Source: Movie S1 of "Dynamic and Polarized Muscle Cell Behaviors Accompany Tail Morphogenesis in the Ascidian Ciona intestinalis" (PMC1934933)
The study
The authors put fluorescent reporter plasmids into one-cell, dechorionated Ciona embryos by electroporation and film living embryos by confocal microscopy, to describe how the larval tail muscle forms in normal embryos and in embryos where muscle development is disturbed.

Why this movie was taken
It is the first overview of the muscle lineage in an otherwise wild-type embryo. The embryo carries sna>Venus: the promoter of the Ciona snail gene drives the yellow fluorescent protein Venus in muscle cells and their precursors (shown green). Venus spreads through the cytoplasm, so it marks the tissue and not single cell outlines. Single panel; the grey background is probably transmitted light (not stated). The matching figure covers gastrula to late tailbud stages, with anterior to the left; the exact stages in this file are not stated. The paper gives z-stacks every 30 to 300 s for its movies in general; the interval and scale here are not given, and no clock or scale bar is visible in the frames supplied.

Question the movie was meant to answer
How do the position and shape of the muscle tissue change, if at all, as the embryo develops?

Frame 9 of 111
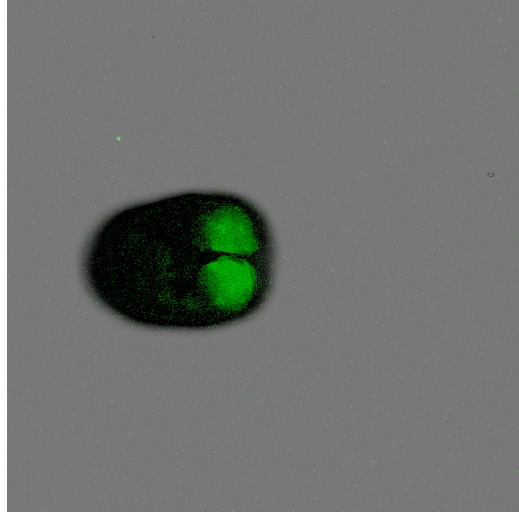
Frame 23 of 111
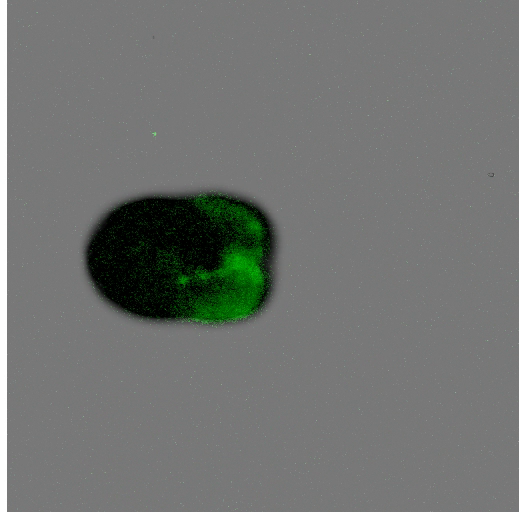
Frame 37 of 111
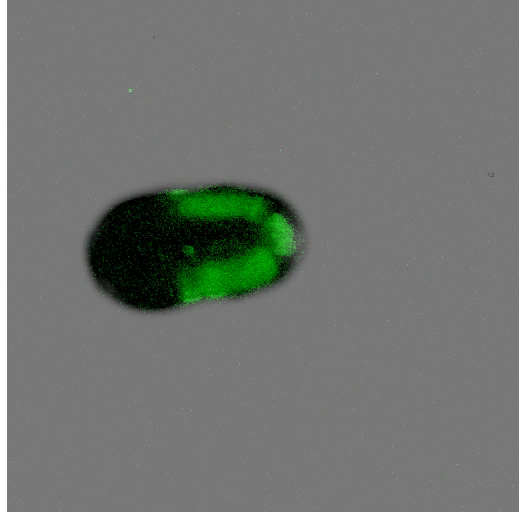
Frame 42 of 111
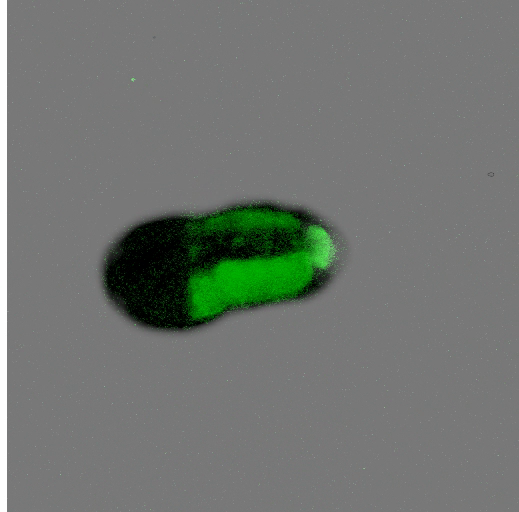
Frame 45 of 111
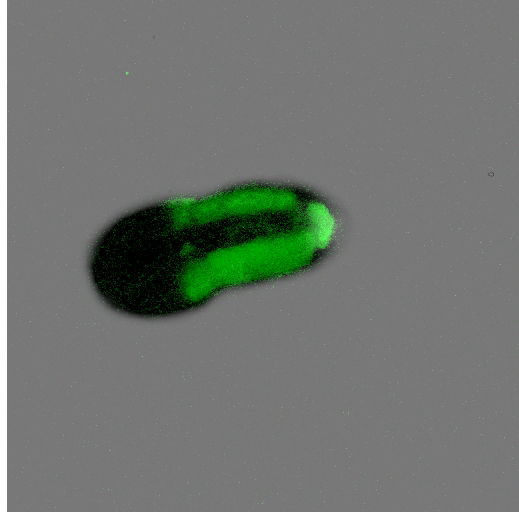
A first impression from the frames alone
Muscle lengthens along the flanks before the tail extends much. Frames: at unchanged magnification (the fixed debris stays put), the labelled tissue goes from compact blocks in the posterior third or so to bands covering nearly half of the body. By eye, each band gains more length than the whole body does. Roll could mimic this on one side, but by frames 35-38 both bands are long at once. Inference: muscle may have an early phase of its own, reaching forward relative to its neighbours, before the later phase when bands and tail lengthen together. This argues against muscle being only stretched passively by the notochord. Alternative: cells stacked in depth at the neurula are laid out into the imaging plane.

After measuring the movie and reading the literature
Early muscle "lengthening" is largely muscle entering view
In one young sea-squirt embryo the glowing muscle seems to shoot forward along the flanks before the tail grows, but much of that gain, most clearly on one side, looks like muscle coming back into the shallow imaged layer and not like muscle stretching ahead of the body.

The deciding test, three-dimensional muscle length against body and notochord, cannot be run on this projected movie, so the cause below is inferred from one embryo.

During gastrulation Ciona muscle precursors sink inward; by the neurula they lie on each flank of the notochord, and the tail then extends. The first reader saw labelled muscle lengthen more than the body between frames 16 and 38 and asked whether muscle has an early forward-reaching phase.

The endpoints are right in 2 of 2 bands: from frame 16 to 37 they gain 68 and 49 px, the body 30. The course is not steady. By frame 27 the bands had gained 45 and 36 px, the body 10. In the upper band the old posterior block dims while signal appears together along the flank. The lower band is less clear: its rear stays bright and its front rises gradually, so some real advance is possible there. The start also misleads: at frame 1 the labelled front lay 43-48% of body length from the rear, and frame 16 is near a trough. After frame 27 only 1 of 2 bands exceeds the body's gain, by 3 px.

The likeliest reason is optical. Figure 1 states maximum projections, and its side views show a slab filled with label; if they are to scale, about 20 um of a 90 um wide embryo was imaged. Invaginating muscle can leave this slab and return. Summed fluorescence dips and recovers to match.

Movie S8 (one embryo) shows cell outlines. The clearly visible sheet grows by about 230 px, of which three tracked middle-row cells supply 57; posterior cells coming into focus supply much of the rest (hand-read). But those cells do lengthen by about 27%, and dim glow suggests the hidden posterior muscle was already there, so true growth may be about 30%. The snail reporter also marks mesenchyme just ahead of muscle, so the band front is not purely muscle.

Against a purely optical account, in both bands the front still moves 10-14 px (about 6-8 um) toward the anterior tip over frames 27-37. This may be real, foreshortening or mesenchyme. Nothing here tests passive stretching by the notochord.

The source paper reports invagination, bilateral positioning and cell elongation from the neurula, but not muscle outpacing the body; Fig 4 starts later. Searches found no direct precedent. The original z-stacks with a notochord marker would settle the residue.

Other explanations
1. A true early muscle-specific phase, reaching forward past its neighbours (about 12%). Needs raw 3D lengths plus a notochord or neighbour marker: neither available. For: 6-8 um residue in 2 of 2 bands; 27% cell lengthening in S8; gradual lower-band rise. Against: upper band fades in together; after frame 27 no consistent excess over the body; mesenchyme in the front.
2. Ordinary neurula elongation of muscle cells in step with the body, trunk nearly constant (about 13% as main cause, likely a real contributor). For: front stays about 85-105 px from the anterior tip after frame 38 while the body grows; the paper states cells elongate from the neurula. Against: does not explain the frame 20-27 jump.
3. Whole-embryo roll alone (about 3%; roll may help muscle enter the slab). For: midline shift and side asymmetry. Against: both bands are long at frames 35-38.
4. Rising reporter level alone (about 2%). For: brightness climbs after frame 27. Against: half-maximum edges agree, and the old block dims first.

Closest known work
Nearest, opened: PMC1934933 (the source). Same: blocks become paraxial bands by invagination and bilateral positioning, and cells elongate from the neurula. Different: no claim or measurement that muscle leads the body. Left as new: only an unproven 6-8 um forward residue in one embryo.
PMC8718802 (opened, keyword passages): Ascidiella aspersa 3D table; late neurula elongates along the AP axis and muscle is annotated in sections; no muscle-versus-body measurement in those passages.
PMC2966392 (not opened, search abstract): Ciona notochord precursors intercalate mediolaterally; the neighbouring process.
PMC8327291 (not opened, search abstract): zebrafish notochord expansion and mechanics of flanking somites; other animal.

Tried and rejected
Steady growth over frames 16-38: rejected, two-step curve. Frame 16 as a fair start: rejected, near the trough of a dip. Threshold bias as sole cause: rejected, half-maximum agrees. Whole label = muscle: rejected, mesenchyme is labelled. Clean fade-in in both bands: tested by fixed bins, holds in the upper, not in the lower, so the claim was narrowed and lowered from 80% to 70%. Focus change: edge blur shift of 2 px is only a weak hint. S9 too short and S2 too late. 3D length, volume and notochord comparison cannot be recovered from this projection.

